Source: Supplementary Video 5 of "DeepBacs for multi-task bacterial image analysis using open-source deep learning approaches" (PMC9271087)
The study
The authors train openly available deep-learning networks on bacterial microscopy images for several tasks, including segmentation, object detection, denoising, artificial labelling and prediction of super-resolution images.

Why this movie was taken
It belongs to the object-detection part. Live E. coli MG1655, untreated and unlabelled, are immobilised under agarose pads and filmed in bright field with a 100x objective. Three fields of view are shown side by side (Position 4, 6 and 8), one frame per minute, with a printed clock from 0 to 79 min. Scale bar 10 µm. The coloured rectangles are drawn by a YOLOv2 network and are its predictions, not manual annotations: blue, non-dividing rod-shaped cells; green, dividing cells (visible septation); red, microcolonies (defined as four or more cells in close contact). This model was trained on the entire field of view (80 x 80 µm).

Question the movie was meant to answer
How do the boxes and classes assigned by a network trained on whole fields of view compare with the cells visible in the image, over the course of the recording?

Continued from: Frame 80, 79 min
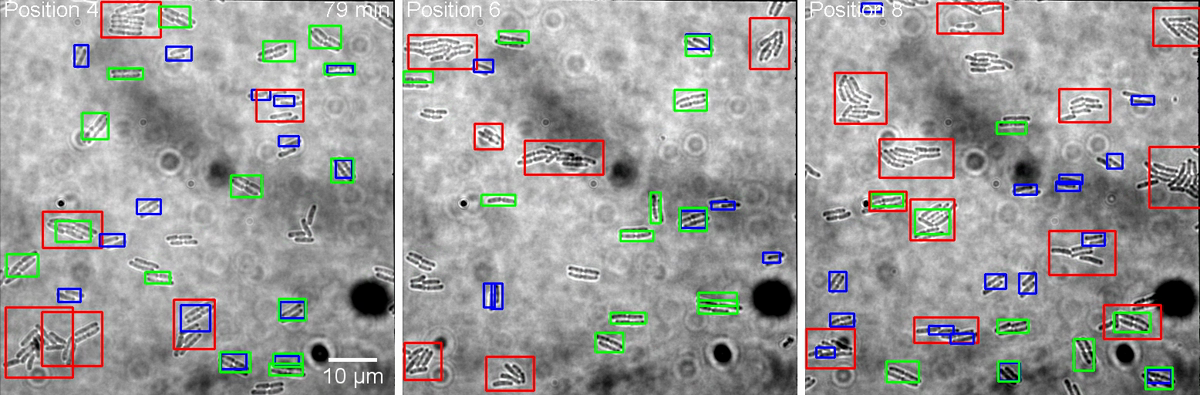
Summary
Unlabelled *E. coli* founders elongate, build midcell septa, split and, because the agarose holds the daughters in place, turn into flat sibling patches. At 0 min most cells are well-separated rods, some with a midcell gap. Each founder then repeats one sequence: the gapped rod bends at midcell, its halves step sideways within a few minutes, and growth brings the sisters flank to flank. Founders are unsynchronised. The first sisters part by 7–12 min (Position 6), many more between 14 and 50 min, and late founders only at 58–74 min. By 50 min some early pairs show second-round midcell gaps, and by 79 min the larger patches are fans or branched groups.

Rods that could be measured lengthened about 1.5-fold in 39 min, a doubling time of about one hour. So most founders manage one division and some enter a second, slower than a 25 min doubling.

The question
The movie answers this partly. Predicted microcolonies rise from 3 at 0 min to about two dozen at 79 min, "dividing" boxes roughly double and "non-dividing" boxes fall, matching the growth of sibling groups. In at least eight founders, the call also changes from "dividing" to "non-dividing" within minutes of the sisters slipping apart. Small cells are detected unreliably: many rods lack boxes at 0 min, newly parted sisters often share one box or have none, and an obvious angled group in right-hand Position 4 is unboxed at 79 min. Position 8's upper-left parallel group is missed at 44 and 64 min but boxed at 79 min, when its top-centre group has lost its box. "Dividing" often encloses parallel pairs, and dark blemishes are boxed at 0 and 44 min. Some classes flicker faster than septation allows.

The companion movie (Supplementary Video 6) shows parts of the same fields with a model trained on 40 x 40 µm regions. Its boxes are better centred, it finds rods missed here at 0 min and more often boxes each sister at 39 min. At 79 min it still calls parallel pairs "dividing", and it splits one lower Position 4 group that this model calls a microcolony. Image scale differs too, and there are no manual annotations, so accuracy and the effect of training region alone cannot be measured.

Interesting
1. Sisters nearly always become side-by-side pairs instead of staying end to end (from 7–12 min onward). In other work most *E. coli* daughters do this on agar but few on hyaluronic acid gel (PMC2818839), and stronger adhesion at old poles makes daughters push together and buckle (PMC5856753). The arrangement is clear; the cause here is a guess. Test: box-free imaging at shorter intervals, adhesin and *lpp* mutants and different agarose stiffness.

2. Timing is uneven. A rod at left centre of Position 6 is still one cell at 79 min, with a midcell gap, while pairs at the left edge of the same field parted by 12 min and are septating again. Starting length and cycle stage explain part of this; variable lag or damage after transfer could add to it. Moderately sure. Test: single-cell length tracking with a viability dye and longer recording.

3. Both members of the left-edge pair in Position 6 show midcell gaps together (50–56 min). They come from one founder, so sisters may inherit similar cycle timing. Low to moderate confidence from one well-followed pair. Test: lineage tracking with fluorescent FtsZ and a membrane dye, comparing sisters with unrelated neighbours.

